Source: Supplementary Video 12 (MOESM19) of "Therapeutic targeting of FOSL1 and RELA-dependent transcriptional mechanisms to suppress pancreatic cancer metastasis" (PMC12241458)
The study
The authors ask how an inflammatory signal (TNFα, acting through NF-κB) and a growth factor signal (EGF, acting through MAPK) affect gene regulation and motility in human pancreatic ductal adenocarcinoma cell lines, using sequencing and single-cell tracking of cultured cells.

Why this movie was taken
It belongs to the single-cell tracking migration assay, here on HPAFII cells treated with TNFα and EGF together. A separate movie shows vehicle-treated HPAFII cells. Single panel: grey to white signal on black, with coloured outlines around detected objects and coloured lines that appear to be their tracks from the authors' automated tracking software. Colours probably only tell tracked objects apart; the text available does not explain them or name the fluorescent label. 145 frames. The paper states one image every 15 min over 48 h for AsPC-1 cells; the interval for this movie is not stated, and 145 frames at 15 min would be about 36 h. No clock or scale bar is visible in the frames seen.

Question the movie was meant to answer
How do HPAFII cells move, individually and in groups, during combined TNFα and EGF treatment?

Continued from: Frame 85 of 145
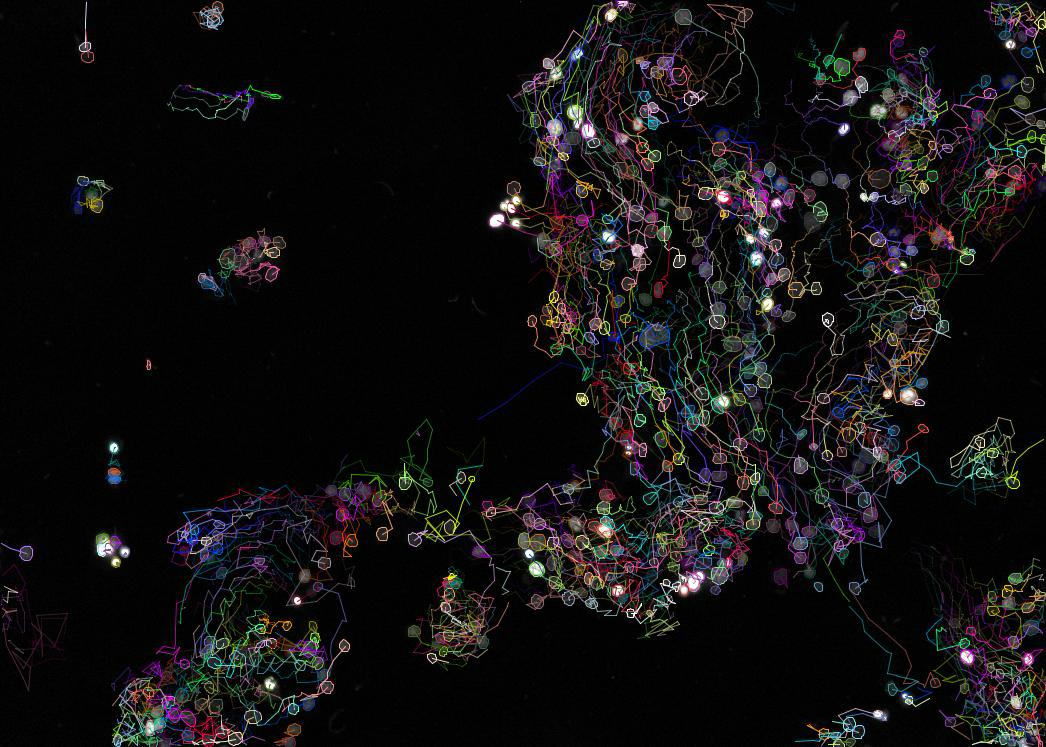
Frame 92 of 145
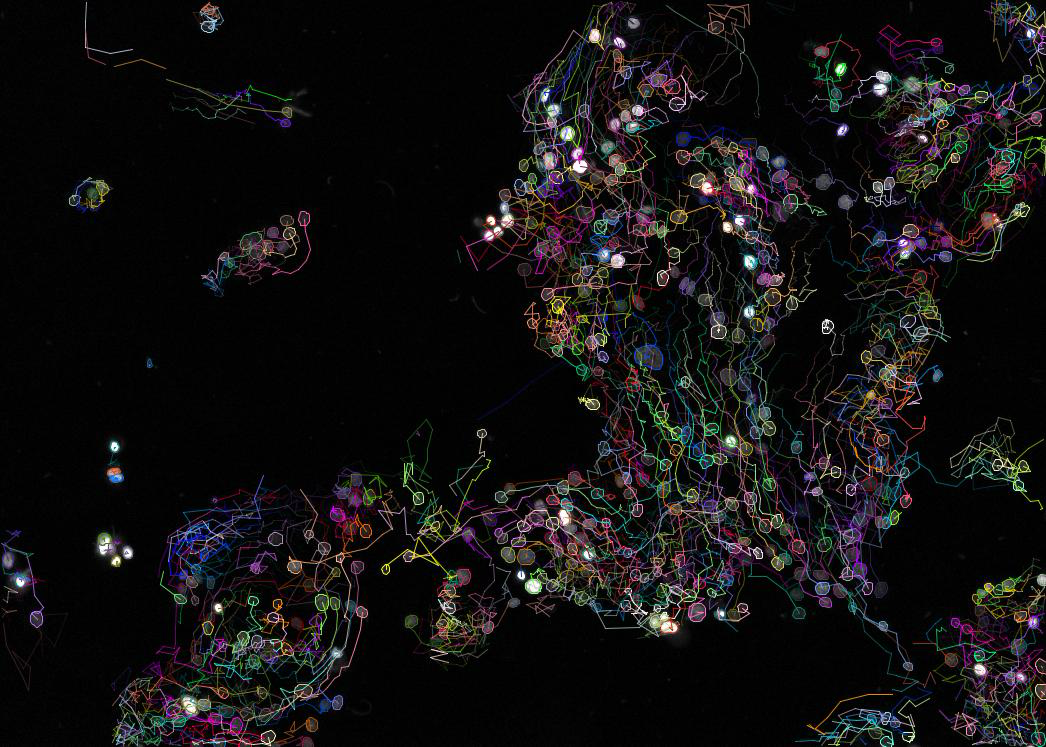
The fused sheet is now pushing its lower outlet forward: cells pass the old contact with the chain, bright edge nuclei shift outward, and the lower margin advances, most beside the compact neighbour. The arriving stream therefore no longer only merges with a stationary edge. The giant nucleus still moves down, but more slowly than many neighbours, perhaps because a large cell is harder to carry. Within the stream, one nucleus condenses and becomes a close pair, and another does so late near the outlet. These are probably divisions, so cells can divide without visibly disrupting collective flow.

The chain has almost come apart in its sparse middle, where a few cells move in different directions, one into open space. In the other corner colony, at the chain's arched end, cells climb the side facing this gap, opposite to the earlier descent of the arched end, suggesting local circulation.

A small isolated cluster of about nine nuclei, almost still until now, stretches toward the islands with one cell in the lead and the rest in a loose train behind. A quiet group can therefore become motile late, probably once one cell polarises outward and pulls on its neighbours.

The bright rim clump swings inward, outward and partly back, strengthening the case for loosely tethered cells rather than crawling leaders.

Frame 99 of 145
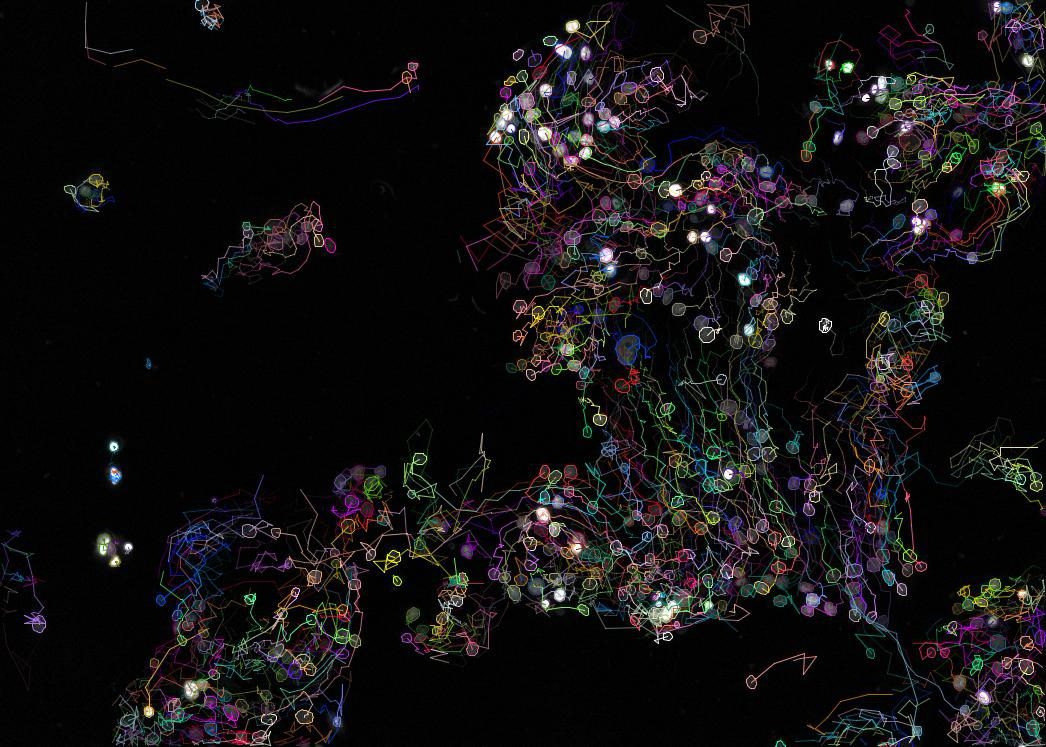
The fused sheet is losing its single flow. Cells below still stream toward the lower outlet, but upper-lobe cells cross to the outer rim and climb it, while the giant nucleus stops descending and edges toward the same rim as nuclei thin around it. It is therefore not simply carried; traction from rim neighbours may now compete with the downward pull. The outlet margin hardly advances. Beside it, cells of the compact neighbour run down in parallel, thinning the column behind them, and a few nuclei appear separated below, so cohesion is leaky at this edge.

The bright rim clump moves inward, then steadily up the rim to bright cells in the upper lobe. That sustained path weakens my reading of loosely tethered, dying cells; some may be viable.

The arched-end corner colony does not keep circulating: a bright nucleus descends its outer side, but the gap-facing side no longer climbs. The stretched small cluster now travels toward the islands as a whole, its rear cells drawn along after the front, as in a train held together by junctions. An isolated pair crosses open space together toward the largest island, slowing at the end. Near the upper compact colony, a bright nucleus narrows and resolves into two, probably a division.

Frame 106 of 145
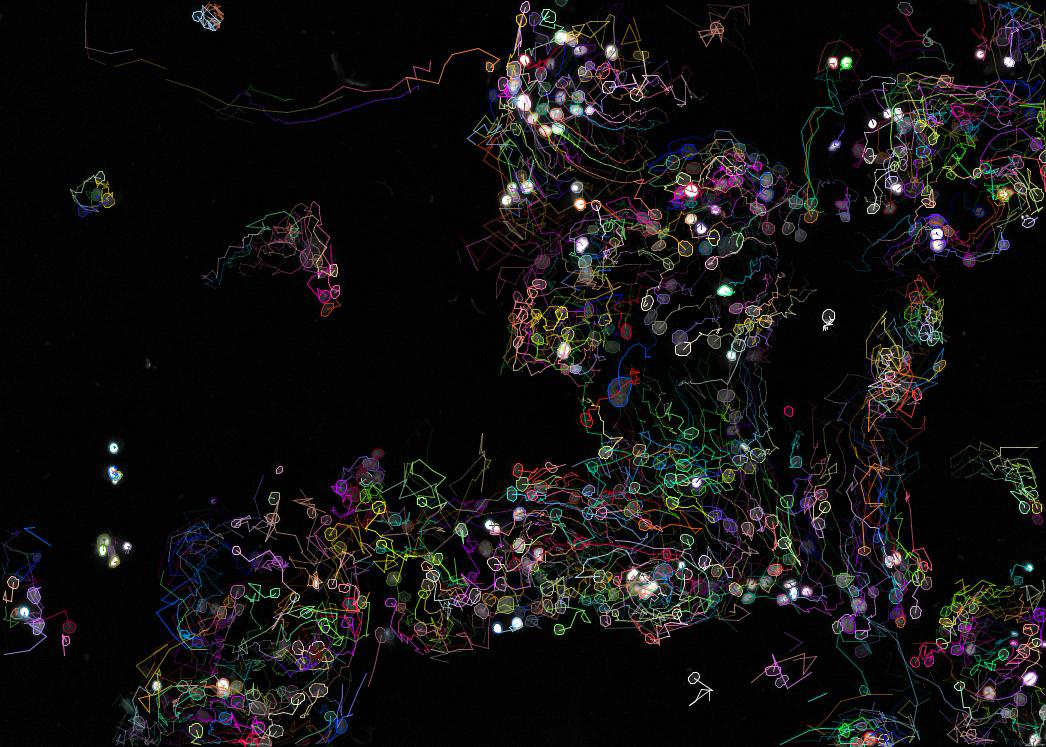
The fused sheet is tearing into an upper ring and a lower mass: cells below continue away from the sparse middle while those above mostly linger or move sideways. The giant nucleus, almost alone in this thinning bridge, descends again along the outer rim, so its earlier outward turn was brief. Traction in divergent directions probably stretches the link faster than neighbours refill it.

The lower mass no longer pushes its outlet outward. Its cells, including several bright ones, turn along the edge toward the arched-end corner colony and repopulate the chain's sparse middle, so the near-break I described is being repaired by incoming cells.

The bright rim clump swings into open space, then back down the rim, reversing its climb; that again fits loose attachment, without settling viability.

The isolated pair did not stall for good: it split, one cell resumed and reached the largest island. The small travelling cluster changes course: its front cells turn and run in file down its island-facing side instead of closing the remaining gap, so a group on the move can redirect without breaking up.

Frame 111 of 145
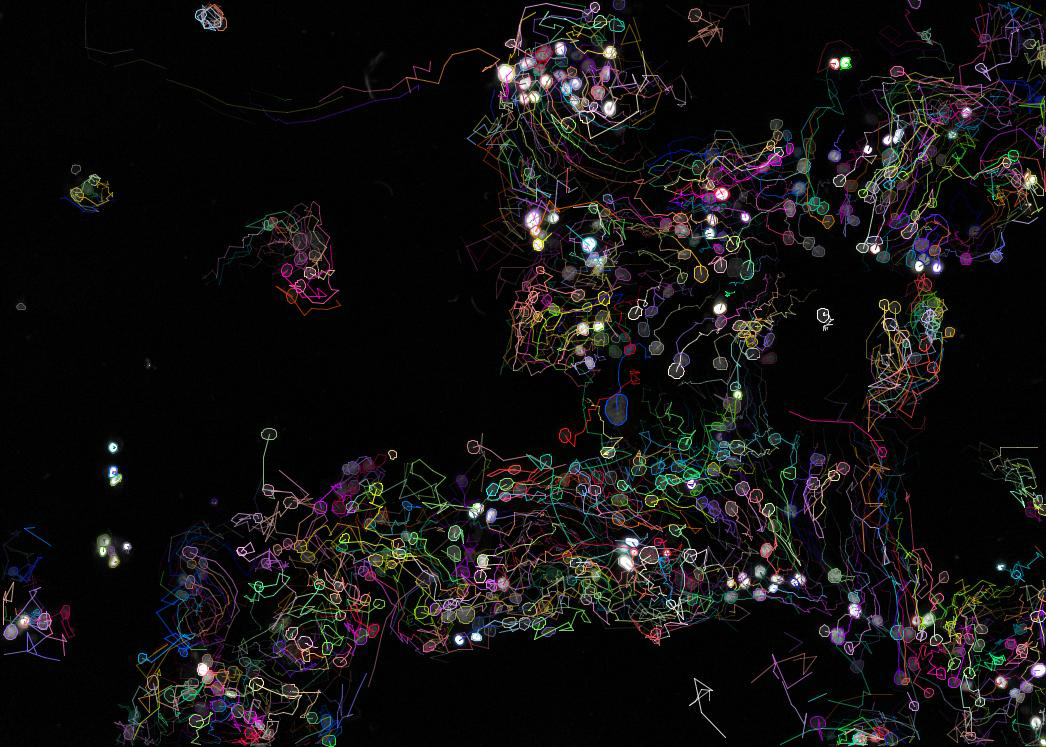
The upper and lower halves of the fused sheet keep separating, but neither scatters: each stays cohesive and reorganises around its own motion. The bright cells of the upper lobe swing up and across into a compact cap that turns as one body, while cells along the ring's top head away from it, across toward the colony on the far side. Nuclei stay sparse in the bridge between, where the giant nucleus creeps down. Lower-mass cells keep moving along its edge toward the arched-end corner colony, whose cells now arc over its top and down the outer side, a short-lived turn in the sense seen earlier. At the lower mass's other end a few cells already move up toward the ring, so the mass is being drawn out at both ends.

The travelling small cluster did not send a file outward, as I implied: its leading cells turned back and curled inward, so junctions probably hold cells at the edge and bend their paths around.

The far-side colony extends bright nuclei down to the column below, almost meeting it. One cell crosses open space in steady steps to that column, and another leaves the top of the corner colony, so individual escape remains the minority behaviour.

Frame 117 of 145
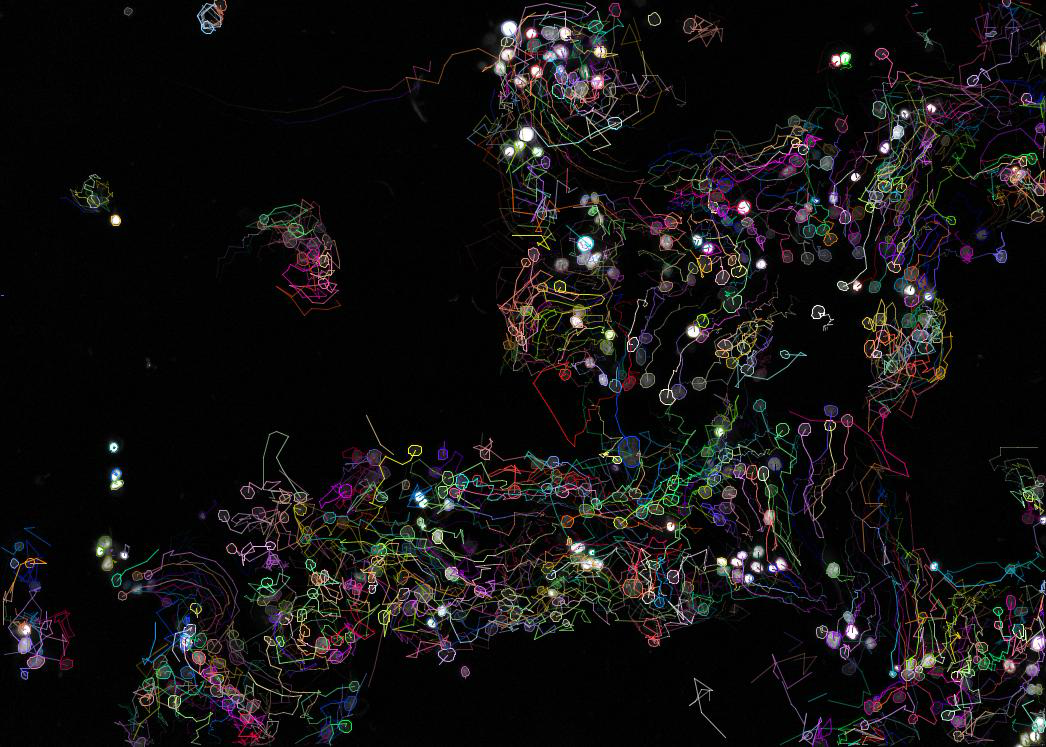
The arched-end corner colony's turn is opening into outward migration: leading cells arch over its top and, instead of simply continuing down the outer side, head into open space and nearly reach the small bright group there. Nuclei behind them follow curved, parallel paths, so followers probably stay coupled to these leaders. The cell I described as escaping from the colony's top only lingered outside before returning.

The giant nucleus has crossed the thinning bridge and reached the lower mass, while a smaller cell made the opposite journey in a few long steps, then slowed at the upper lobe. Guidance is therefore local, not one field-wide direction. From the far end of the lower mass, more cells advance upward in parallel.

Bright cells of the upper cap mostly shift outward together, with little net turning, as if the cap were starting to pull away. The bright rim clump hardly shifted, then jumped up toward them, consistent with loose attachment. The far-side colony has now met the column below, so fusion continues alongside tearing.

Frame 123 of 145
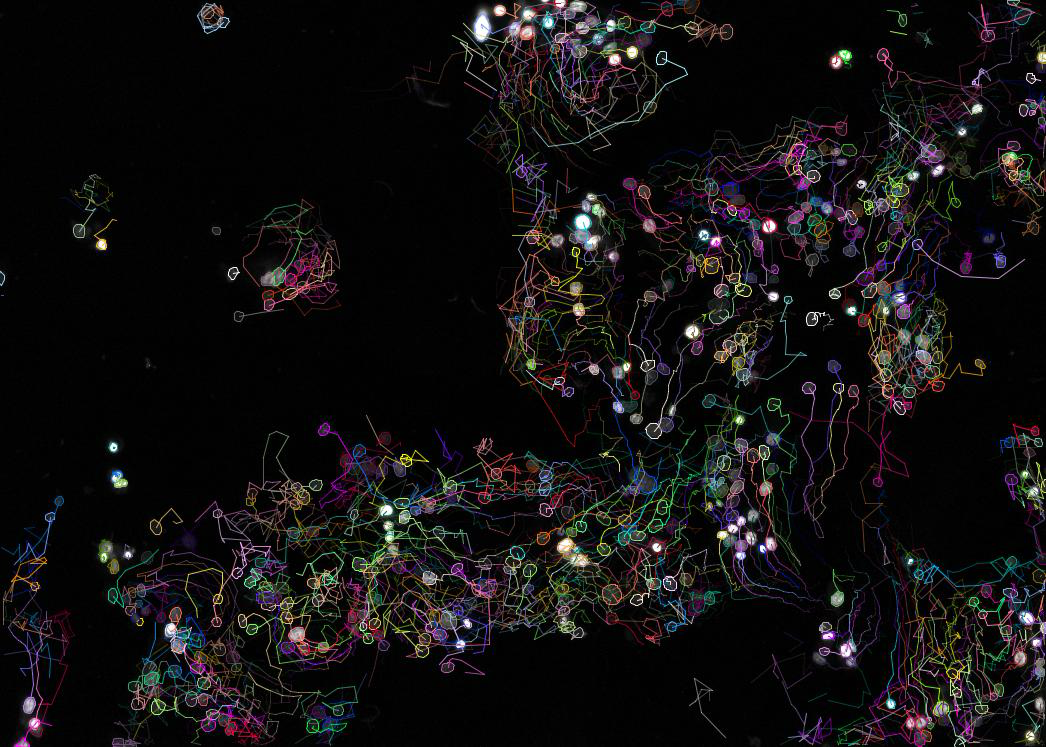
The upper cap now pulls away from the fused sheet: its cells shift together toward the field's upper margin while turning as a group, leaving only one or a few nuclei in the gap below. The bright rim clump moves steadily with this departure and ends beside the cap, so my earlier "jump" was the start of sustained travel. Active crawling or towing by the cap could both explain it.

Below, cells at the ring's lower edge descend in parallel into the thinning bridge, while the giant nucleus moves deeper into the lower mass. Tearing is therefore being partly repaired by cells following into the space. At the lower mass's far end, the bright group turns upward along the route already taken by the parallel file, probably following neighbours ahead.

In the travelling small cluster the nuclei shift together to the lower side, away from the islands, with two lying slightly outside, so it may be turning or simply backing up. A large, lumpy nuclear signal inside it brightens, as a rounding or large, possibly multinucleate cell would. The corner colony's leaders stall near the small bright group, so their outward migration is not persistent.

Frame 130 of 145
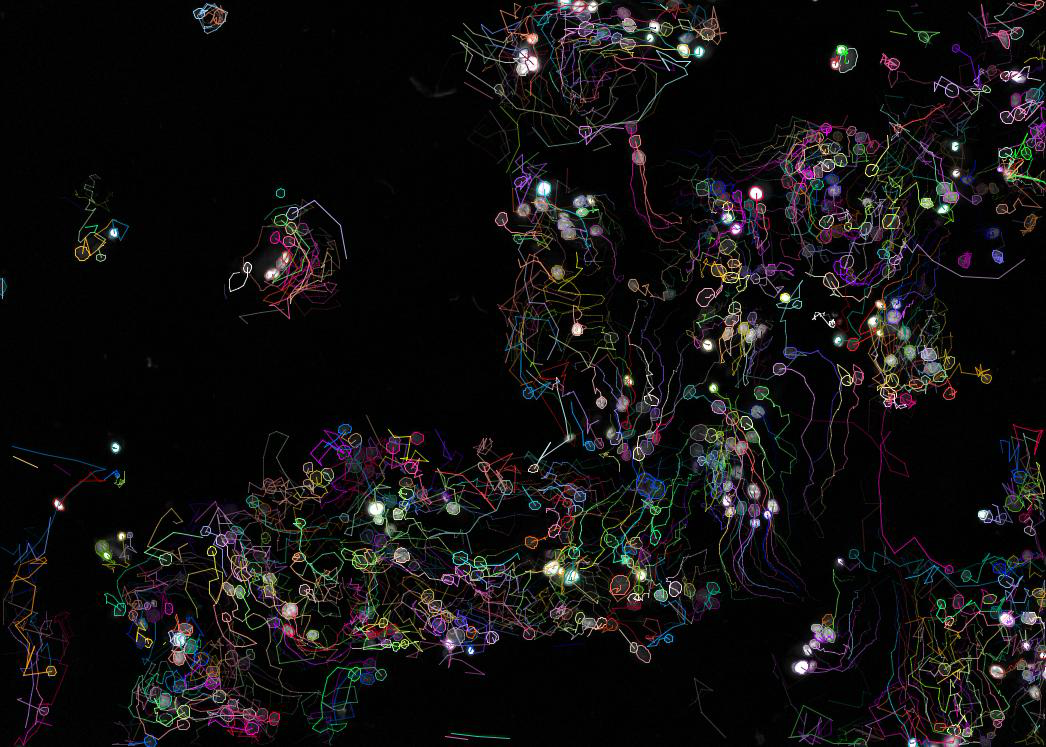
The fused sheet is being stretched lengthwise while it repairs its torn bridge. Cells from the ring's lower edge keep descending in parallel until they almost reach the giant nucleus, which scarcely moves, so the gap to the lower mass is nearly closed. In the upper lobe, bright nuclei move the opposite way, and two cells leave in single file and cross the new gap most of the way to the departed cap. Cells probably follow a leader through a retained junction, though two cells choosing the same path would look similar.

The compact colony beyond the ring now rotates: its sheet-facing side rises, its far side descends and its lower edge runs back toward the sheet. Opposite sides moving oppositely fits a turning colony better than a passing stream. The bright rim clump turns inward along the cap's trailing side. At the lower mass's far end, the bright group keeps rising, but the file ahead divides.

The small cluster swings its nuclei back up toward its top, so it rocks rather than turning steadily, and its lumpy nucleus resolves into two bright ones. The corner colony on the column's side thins as cells move down out of view.

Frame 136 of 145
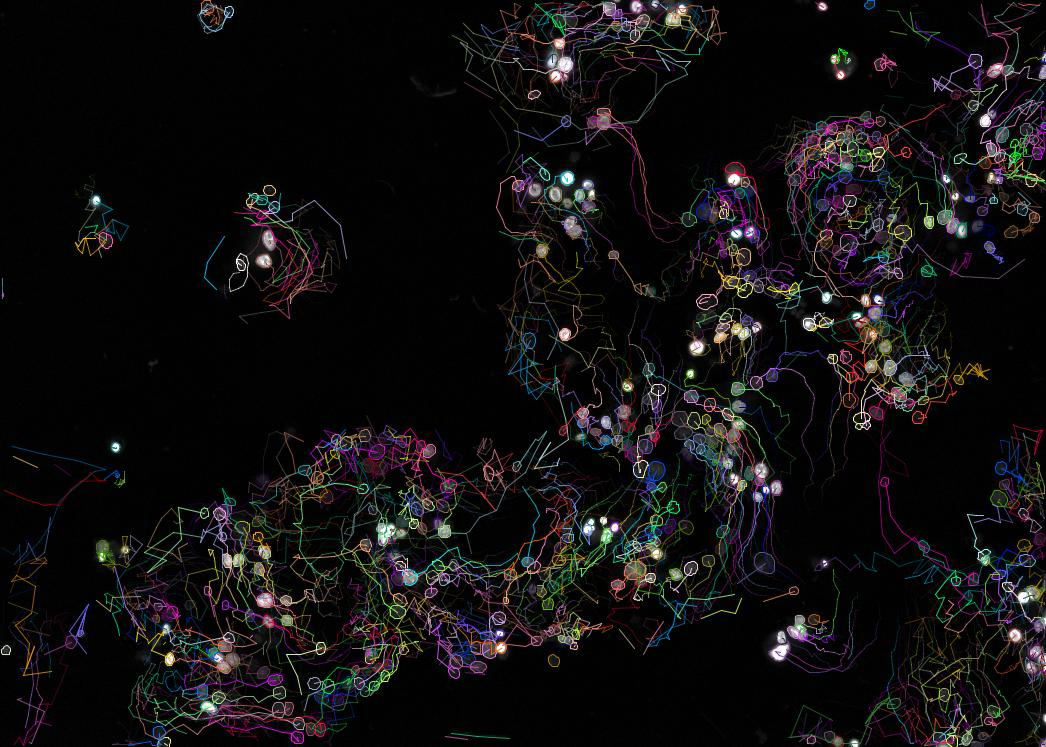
The torn sheet is now being closed from both sides. Ring cells coming down meet the giant nucleus, which edges back up towards them instead of going deeper. In the lower mass, a bright clump streams steadily the same way and loosens into several small bright objects. My earlier account of repair by descending cells alone was therefore incomplete. Renewed contact probably realigns polarity, though whether the clump is dividing, dying or just separating is unclear.

In the cap's gap, the follower catches its leader early, then both turn along the cap's underside, which fits a retained junction better than a chance shared path. The bright rim clump moves further inward.

The far-end bright group rises slowly. Below the column, one cell climbs open space in even steps along an earlier track, so solitary crawling persists. The rotating compact colony keeps turning, and its nuclei, still rising on the sheet-facing side and descending on the far side, now crowd over its top. In the small cluster, the top nuclei pass over the top away from the islands and then begin to come back as the bright pair stays almost in place, again more a swing than a steady rotation.

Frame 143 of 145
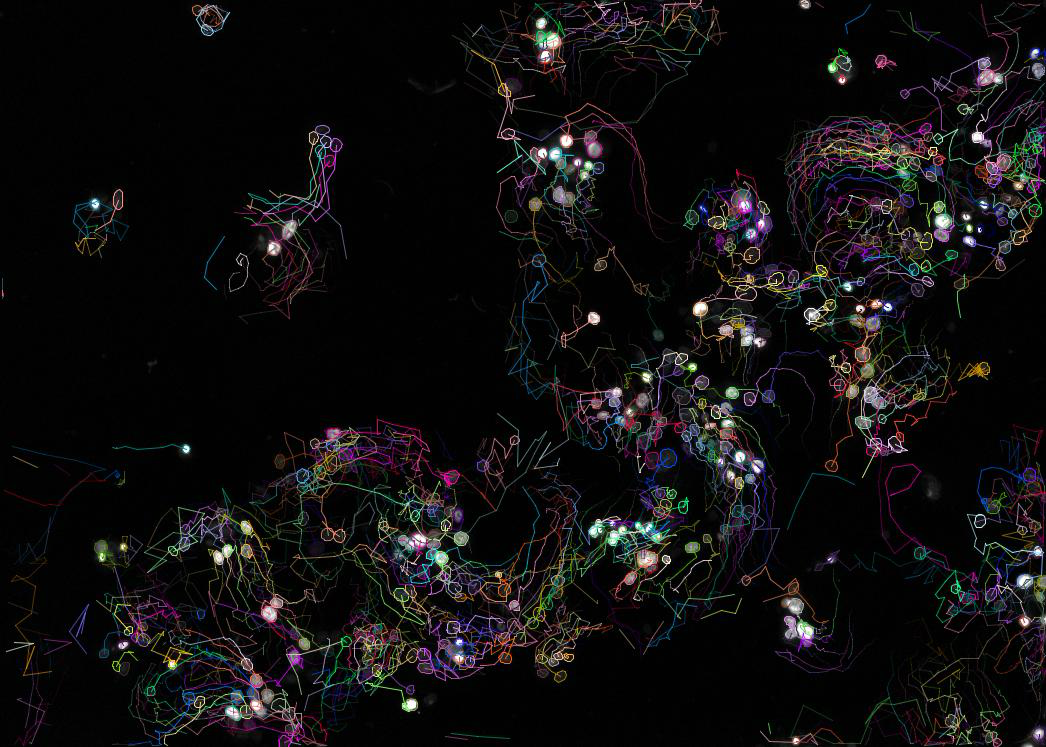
The small cluster is breaking up. Its top nuclei reverse their swing and sweep back toward the islands and then, from midway, leave as a tight file of about six into open space, moving several times faster than typical colony cells; the two bright nuclei edge after them but stay behind. My reading of confined circulation was therefore incomplete: the cells share a heading only from this last reversal, and a leader probably then escaped the curved edge while junctions kept followers close.

The rotating compact colony is slowing. Nuclei that crowded its top still run together along the rim toward its far side, leaving long concentric paths, but its sheet-facing side and lower edge no longer complete the circle. The turn is opening into a one-way stream.

The pair below the cap does not stay with it; at least one turns back into the upper lobe, while other cells enter the gap from the cap's outer side. Rejoining is thus reversible. At the bridge, the giant nucleus edges slightly further up. One bright isolated cell moves straight toward the islands after sitting still, but crawling and drift cannot be separated.

